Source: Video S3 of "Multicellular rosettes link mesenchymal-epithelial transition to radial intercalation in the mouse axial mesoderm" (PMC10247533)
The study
The authors use fixed and live mouse embryos to study how axial mesoderm cells form the epithelium of the node and notochordal plate at the embryo surface, which is covered by endoderm, and test what the polarity protein Par3 does in this.

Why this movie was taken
It shows a control embryo, for comparison with embryos lacking Par3 in embryonic lineages. The intact live embryo expresses ZO-1-GFP (white), a tight junction marker that shows cell-cell junctions. Right: unannotated movie. Left: same field with colours added by the authors: surface endoderm cells in shades of dark blue, axial mesoderm at the surface ("emerged") in yellow, axial mesoderm below the surface ("unemerged") in cyan. According to the related figure, imaging starts at about E7.25 and views are ventral, anterior up, as maximum-intensity projections of confocal stacks. One frame every 12 min; the printed clock runs from 0.0 to 8.0 h. Scale bar 50 µm.

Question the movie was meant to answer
How are the ZO-1-GFP-marked axial mesoderm regions arranged relative to each other and to the surface endoderm, and does this arrangement change over time?

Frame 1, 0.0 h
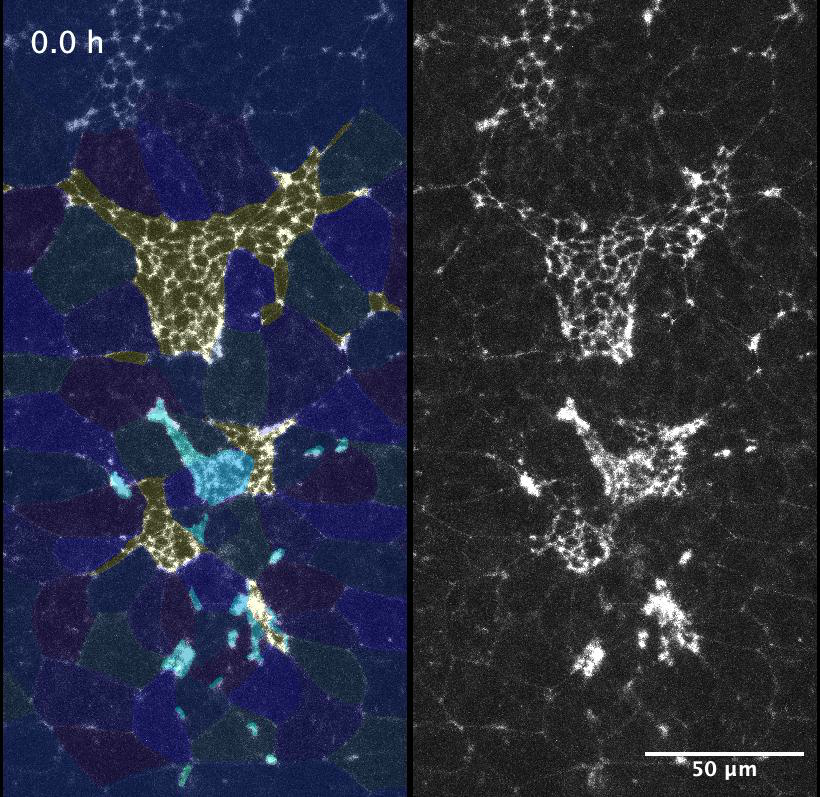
Axial mesoderm is here building an epithelium in separate patches beneath and between the cells of the surface endoderm. In the mouse gastrula, its precursors leave the epiblast at the anterior primitive streak as mesenchyme, regain apical-basal polarity and insert into the surface layer, pushing endoderm cells apart (PMC4154294); they form the node, whose cilia later help set left-right asymmetry, and the notochordal plate. ZO-1 marks the tight junctions that seal cells around their apical surfaces, so it shows both where polarity has been established and how large each apex is. This control movie asks how the patches relate to one another and to the endoderm, as a baseline for loss of Par3.

At the start, endoderm cells are broad and flat, with thin junctional outlines. Emerged axial mesoderm has tiny, tightly packed apices: a large anterior sheet sends arms between endoderm cells, and two smaller islands lie posterior to it. One island abuts a cluster annotated as still below the surface; the projection flattens depth, so that distinction rests on the authors' annotation. Farther posterior, ZO-1 is mostly in compact, dense foci, probably small groups with little apical area; one of these is already annotated as partly emerged. Because many unemerged groups already concentrate ZO-1, junction assembly probably precedes surface exposure. The endoderm still separates the patches, so the midline is discontinuous.

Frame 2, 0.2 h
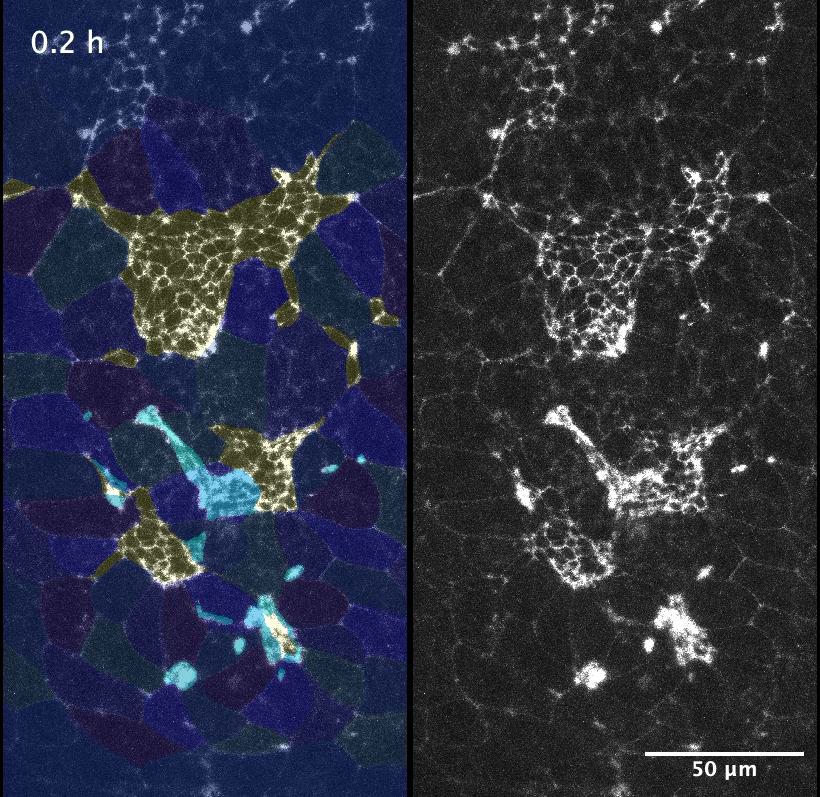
The islands are opening their apical surfaces where they already sit, and the endoderm still separates them. In the posterior island, ZO-1 now outlines wider, clearer rings, and the emerged part of the central island has broadened beside its unemerged neighbour. Apical expansion of cells that already have junctions, perhaps with more cells inserting from below, could explain both in only 12 min; sharper focus could exaggerate the rings.

A dense ZO-1 focus lateral to the posterior island, wholly unemerged before, now includes a small emerged portion in the authors' annotation. This suggests that a group can begin to surface as a narrow opening between endoderm cells, supporting the idea that junctions assemble before exposure. The farther posterior foci have become more compact, and one shows small rings at its posterior edge, probably apices starting to open. No patches have fused; the posterior groups lie slightly farther from the anterior sheet, which may reflect tissue stretch or drift.

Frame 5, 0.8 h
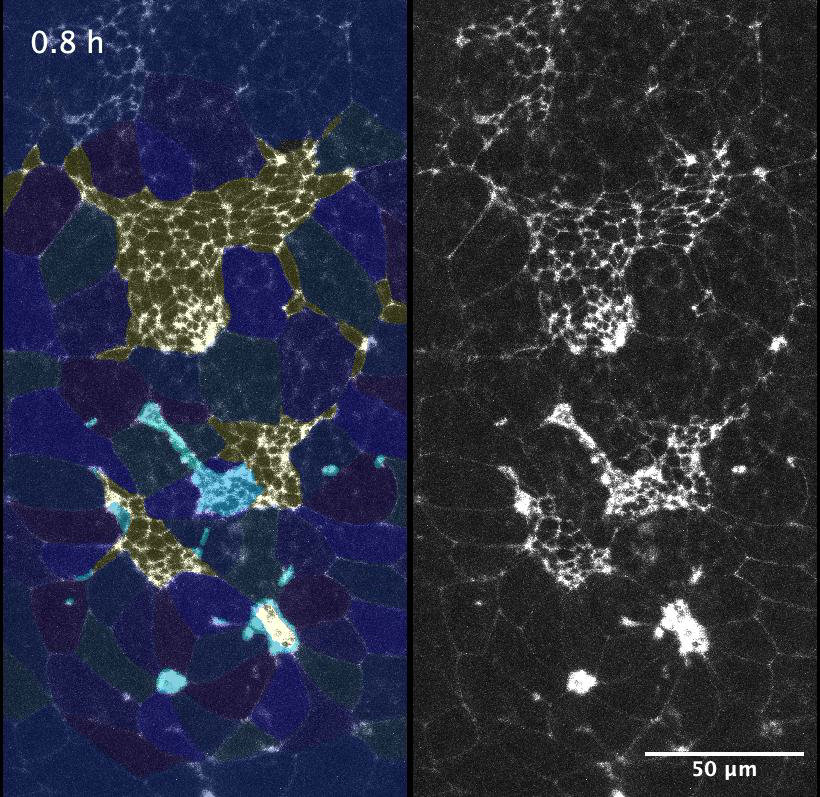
Neighbouring patches of axial mesoderm are starting to join, while the main midline gap stays filled by endoderm. In the authors' annotation, the lateral focus that had just begun to surface is now continuous with the posterior island, and a thin emerged strip between endoderm cells has linked to the posterior corner of the anterior sheet; several other lateral strips remain separate. Endoderm cells probably part along their shared borders as axial cells insert there, so the patches join edge to edge; the movie cannot show whether endoderm is pushed aside or slides away.

The anterior sheet has wider, cleaner apices toward its front, and those in one arm are elongated along it, as if stretched. Its posterior tip keeps tiny, ZO-1-dense apices, probably the cells that emerged most recently.

One far-posterior focus exposes a larger share of its surface, yet its ZO-1 remains dense, so exposure seems to precede full apical expansion. Its neighbour stays buried and compact. The unemerged central cluster already shows small junctional rings, supporting polarization before exposure.

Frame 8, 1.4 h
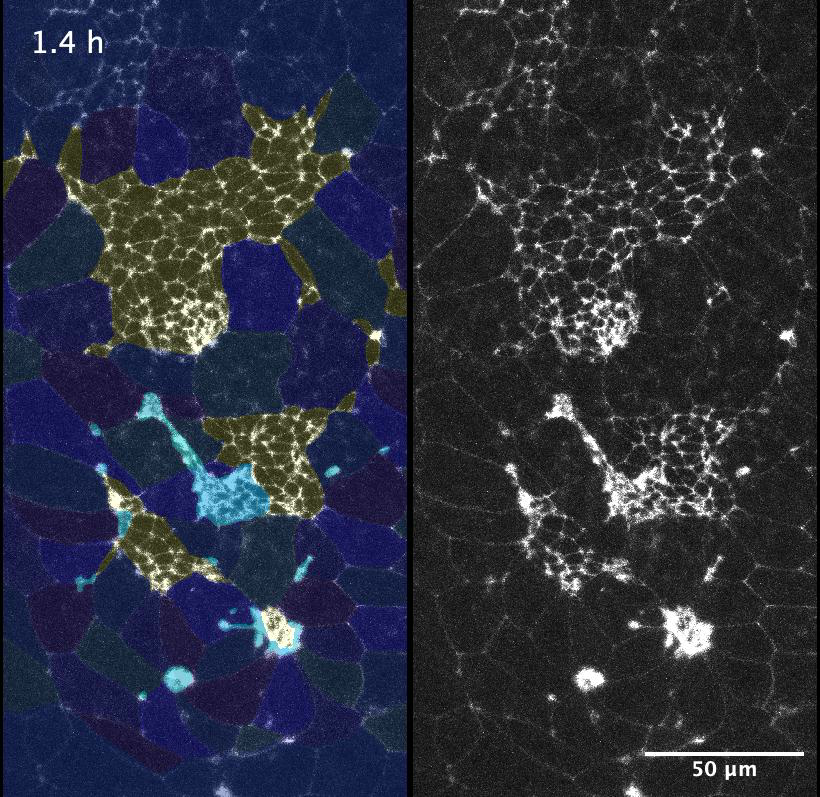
Emerged axial mesoderm is now growing mainly by exposing more cells within each patch, while endoderm still fills the midline gap. In the central island, the emerged area rises from about 470 to 770 µm² and the number of outlined apices rises roughly in step, so their mean size stays near 25 µm². Cells inserting from below, or apices previously too crowded to resolve, probably supply most of this growth. In the anterior sheet, which has also widened laterally, apices are both more numerous and slightly larger, and even its dense posterior tip shows more distinct apices.

The unemerged cluster beside the central island has not been used up by this growth: it remains dense and buried, even a little larger, with its strand intact. Junctions are therefore not sufficient for immediate emergence; endoderm cover or local apical remodelling may be limiting. The posterior island has extended toward the midline, where a small ZO-1-rich group adjoins its tip. The partly emerged far-posterior focus is rounder and shows small openings, whereas its neighbour remains compact.

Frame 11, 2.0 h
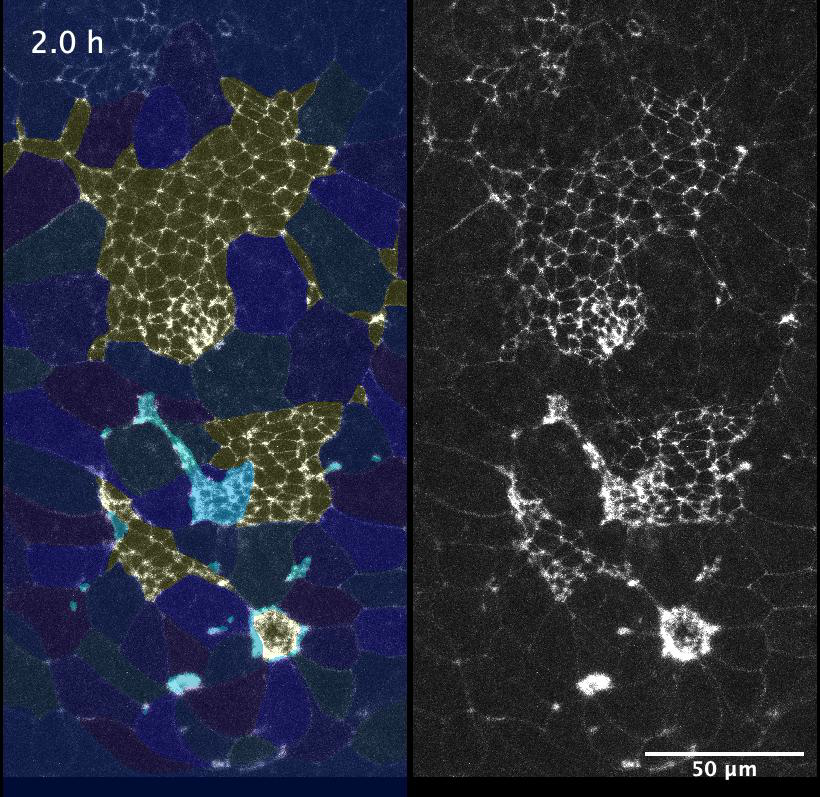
Buried axial mesoderm is surfacing from the middle of a group, and more slowly from an edge that has already emerged. The far-posterior focus has turned from a dense mass into a ring, with fine meshwork exposed in its centre and a ZO-1-dense rim still annotated as below the endoderm. Its central apices have probably expanded first while surrounding endoderm still overlaps the margin. Its compact neighbour shows no such opening, so groups emerge asynchronously.

The central island has gained another 250 µm² or so of emerged surface, but the adjoining buried cluster has lost only about a tenth of its area. The emerged border has therefore advanced only slightly into that cluster, where some crowded junctions have loosened into rings, and most of the gain came from elsewhere in the island. The island's posterior edge is straight, perhaps reflecting tension against the endoderm.

The anterior sheet's outlines are thinner and more polygonal, with its posterior tip still opening, and one lateral arm now joins a neighbouring strip. Endoderm still fills the midline gap.

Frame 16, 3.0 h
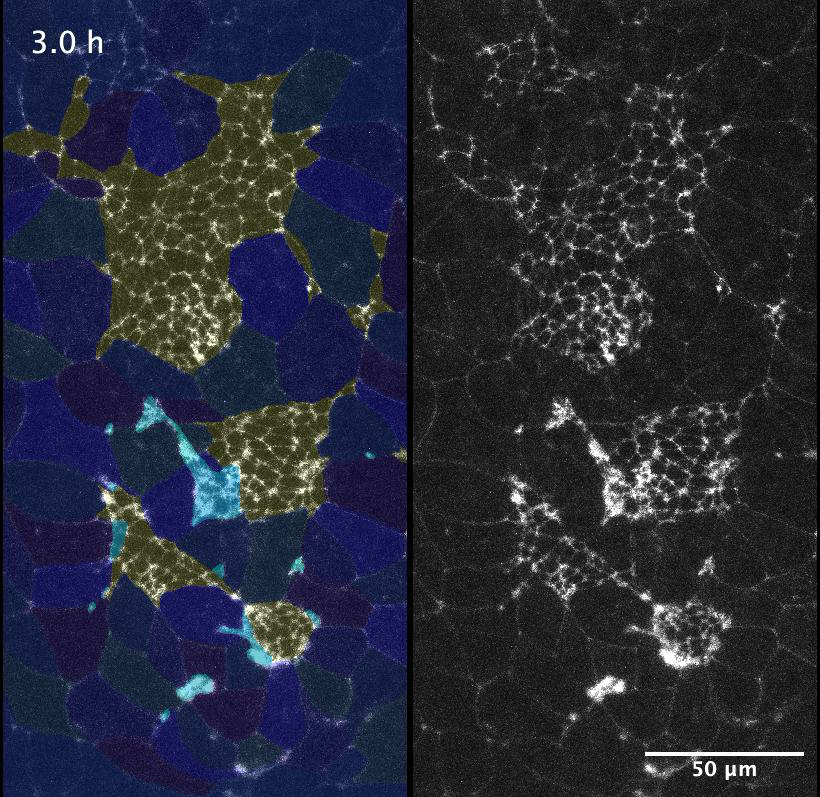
The far-posterior group has continued the centre-out emergence seen at 2.0 h. Its ring has broadened steadily into a sheet of small, distinct apices, about doubling its emerged area to some 260 µm², roughly three quarters of the group. The dense ZO-1 rim now persists mainly on one side, which the authors still annotate as buried. The cells there probably remain under overlapping endoderm or keep constricted apices, so emergence is uneven around the margin. This expansion also brings the group up to the tapered, ZO-1-rich tip of the posterior island, leaving almost no endoderm between them.

An endoderm cell beside one lateral arm of the anterior sheet has meanwhile divided. It shrank from about 490 to 230 µm² between 2.4 and 2.8 h, as cells do when they round up for mitosis, and at 3.0 h two small cells lie in its place, with emerged axial mesoderm occupying part of the space it vacated. Endoderm division may therefore open room at the surface, at least briefly.

The buried central cluster yields only a little more to the emerged area, the compact far-posterior neighbour stays closed, and the midline gap persists. The anterior sheet is slightly narrower, perhaps from early convergence, though tissue drift or curvature could contribute.

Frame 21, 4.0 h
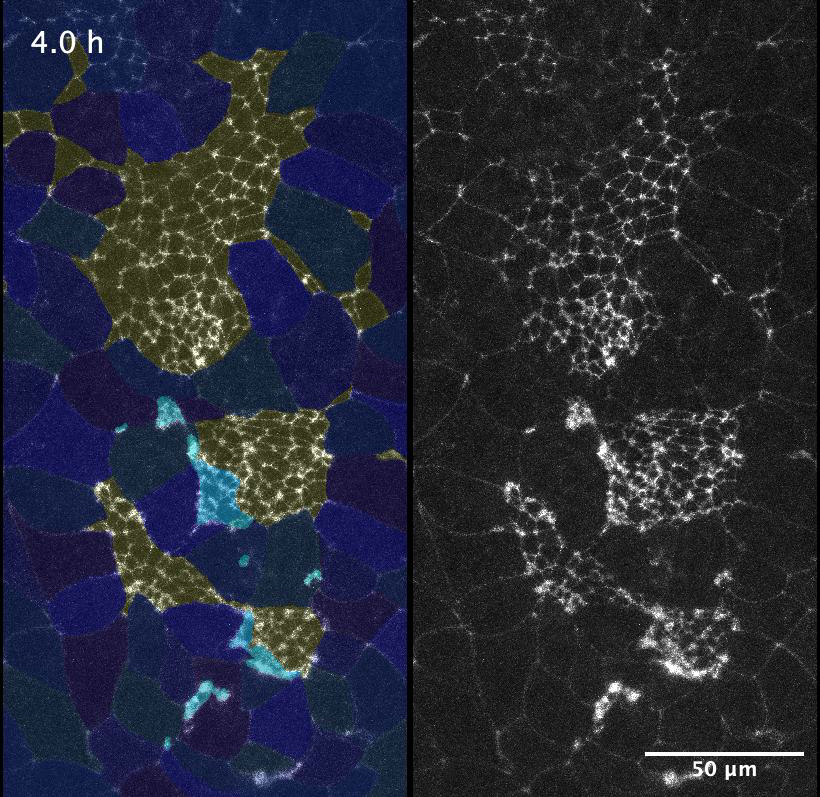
Buried axial mesoderm keeps surfacing mostly where it adjoins emerged cells. At the central island, the emerged area has closed over an endoderm wedge to reach the buried strand, and the dense ZO-1 beside it has resolved into separate rings, making the apical mesh more uniform. The strand itself has thinned and parted, leaving its ZO-1-dense head as an isolated buried group beneath a long endoderm cell in the midline gap. The buried cluster remains largely buried in the annotation, so its apices seem to open before they are exposed. The last buried flank of the posterior island is now annotated as emerged, and its tapered tip touches the far-posterior group. That group has changed from round to angular as its apices widened, perhaps because neighbouring endoderm now pulls on its corners.

The compact far-posterior neighbour has gradually stretched into a bent, beaded chain, still unemerged. It may be spreading along endoderm borders in search of an opening, or being deformed by shifting endoderm.

The anterior sheet's front is narrower and its posterior tip has opened slightly, but endoderm still fills the gap to the central island. Beside the lateral arm, the two daughter endoderm cells have each re-expanded to about 200 µm².

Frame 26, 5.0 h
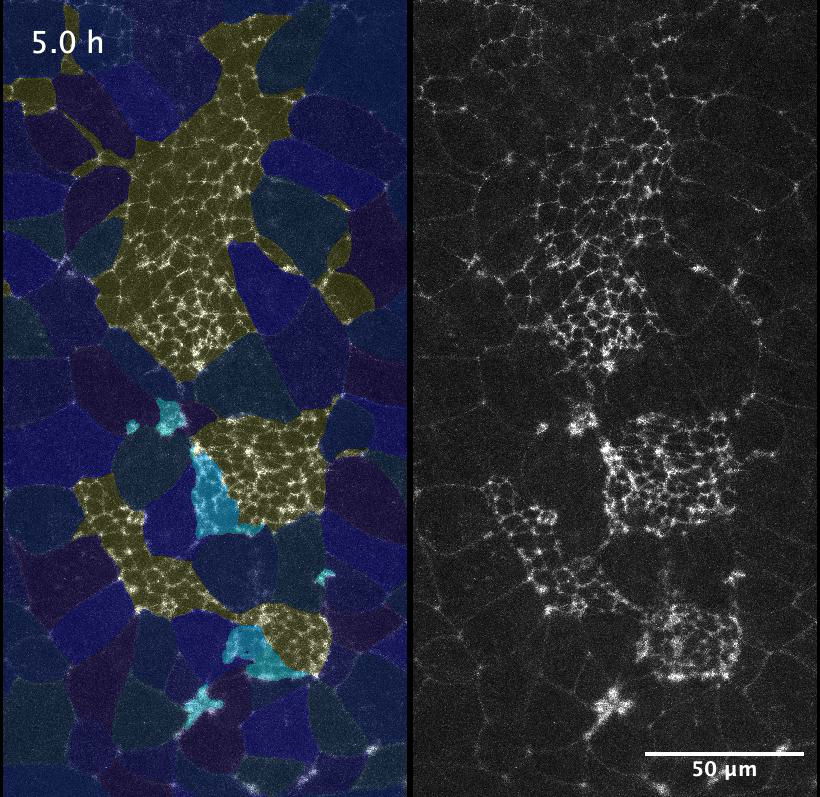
Axial mesoderm apices are now expanding while still beneath the endoderm. In the far-posterior group, much of the dense ZO-1 rim has gradually loosened into meshwork, leaving a thin bright line at the posterior edge, and the group has become squarer. The area annotated as buried has grown from about 140 to 240 µm², while the emerged part has gained only a little. Apical opening and exposure are therefore separable: cells probably enlarge their apices first, then wait for endoderm to withdraw. The central buried cluster fits this, keeping open rings without much further exposure.

The posterior island's apices have widened, and since about 4.6 h its point contact with the far-posterior group has become a continuous emerged neck, still only about 2 µm wide. The compact far-posterior neighbour has drawn its bent chain into a star with a trailing arm, still unemerged; its arms may be probing endoderm borders.

The anterior sheet has narrowed, and its posterior tip now tapers between endoderm cells. Faint ZO-1 points lie between this tip and the small buried group ahead of the central island, perhaps an early bridge, but the midline gap remains.

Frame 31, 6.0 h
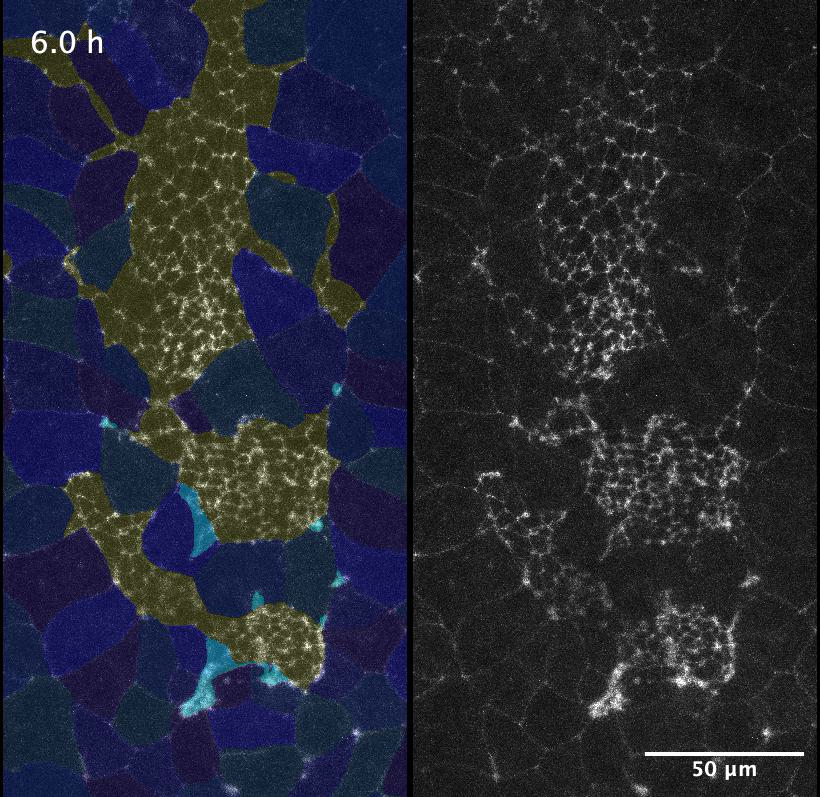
Axial mesoderm has now bridged the midline gap, joining the anterior sheet to the central island. The small buried group between them first spread its compact ZO-1 into a branched mesh with open rings and sent an arm to the sheet's tip, then surfaced within about 12 min near 5.8 h, and the link persists at 6.0 h, about 5 µm wide. The long endoderm cell over it changed at the same time: its visible area collapsed between 4.8 and 5.6 h, and at 5.8 h two separate, re-expanding cells in the same shade flank the bridge. This matches the endoderm division seen at 3.0 h, so the covering cell probably divided and the group surfaced between its daughters, although axial cells could instead have split its surface.

Groups also join before emerging: by about 5.6 h the star-shaped far-posterior neighbour had linked to the buried flank of the adjacent group, both still annotated beneath endoderm. Its arms may therefore serve to make contacts, though shifting endoderm could have brought the groups together.

The central buried cluster has shrunk to a strip as its already open apices became exposed, supporting expansion before emergence. The anterior sheet keeps narrowing, while endoderm still separates the central and posterior islands.

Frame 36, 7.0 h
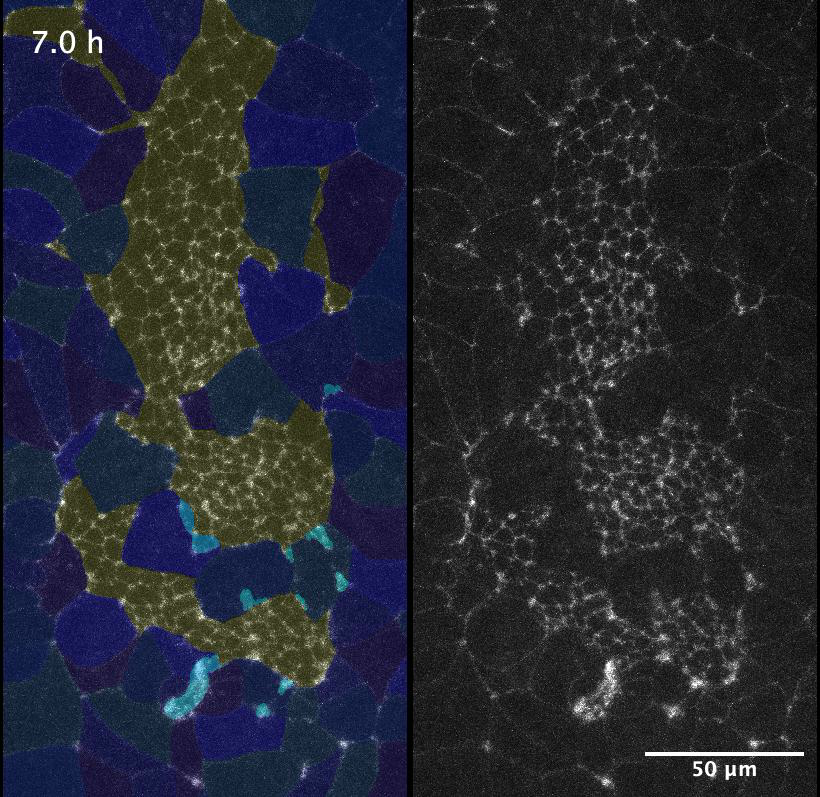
Axial mesoderm is consolidating its links into continuous epithelium. The bridge from the anterior sheet to the central island has persisted and widened to about 7.5 µm, and the crowded ZO-1 at the sheet's posterior tip has opened into more even rings. The far-posterior group has lost its round outline and most of its dense rim, spreading into a wedge that broadly joins the posterior island. Its buried flank shrank mostly by 6.6 h as this neck thickened, so those cells probably surfaced into it.

The star-shaped neighbour did not follow: it condensed into a curved, ZO-1-dense rod with only a narrow buried connection. This suggests that contact alone does not trigger apical opening.

The buried strip on the central island's flank was almost gone at 6.6 h but has begun to lengthen again. Small buried extensions also project from the central and far-posterior groups along or beneath the endoderm cells between them, perhaps preparing another bridge, but that gap remains. An endoderm cell beside the posterior island's lateral tip has contracted to about a third of its area since 6.6 h, as the cell beside the anterior arm did before dividing. Some thin lateral strips beside the anterior sheet shortened or disappeared, perhaps as their cells rejoin the sheet or endoderm closes over them.

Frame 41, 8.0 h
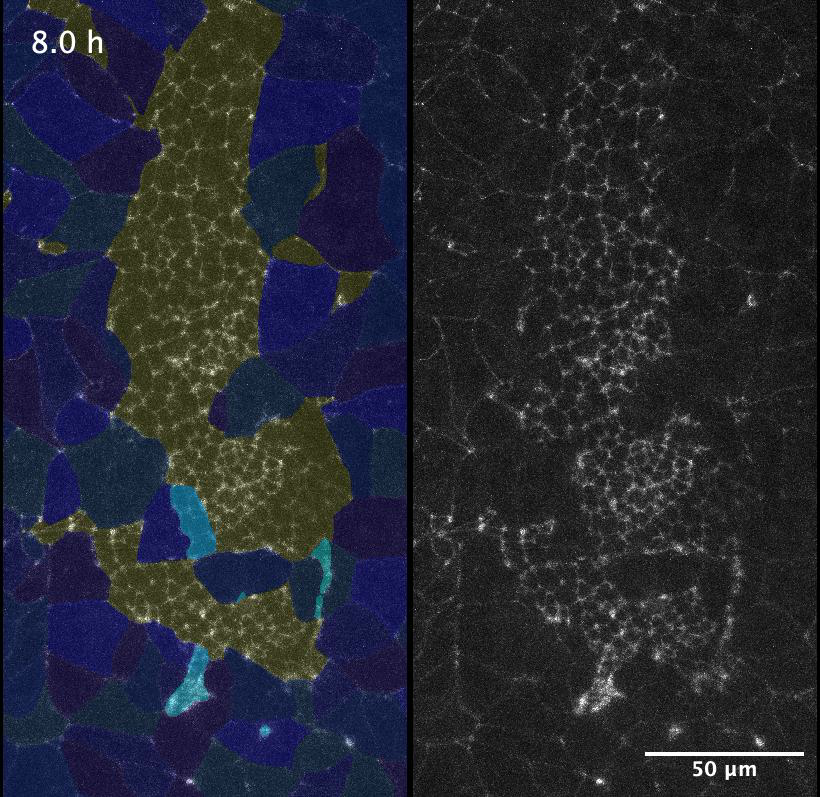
Axial mesoderm has joined its anterior sheet and central island into one broad epithelium, while the gap to the posterior groups stays open. The bridge has roughly doubled in width to about 14 µm, its junctions have opened into even rings, and the small endoderm cell beside it has shrunk to a sliver of about 35 µm², probably because neighbours cover it or it leaves the layer.

Emergence is not one-way. On the central island's flank the buried strip has regrown to about 200 µm², and over half of it lies where cells were annotated as emerged at 6.6 h. Endoderm has probably slid back over them, unless the faint signal made depth harder to judge. On the other side, separate buried pieces aligned and joined into a nearly continuous strand by 8.0 h, so cells there seem to connect beneath the endoderm before parting it. The endoderm cell between these two has flattened.

The contracted endoderm cell beside the posterior island divided by 7.4 h, and a thin emerged arm now extends past its larger daughter. The posterior rod has loosened into a triangular, still-buried mesh, so contact may promote opening after a delay. One side of the central island has widened while its ZO-1 faded to near background, so apices there are unclear. Over 8 h, scattered patches have thus merged largely into a midline epithelium, with endoderm increasingly displaced or enclosed.

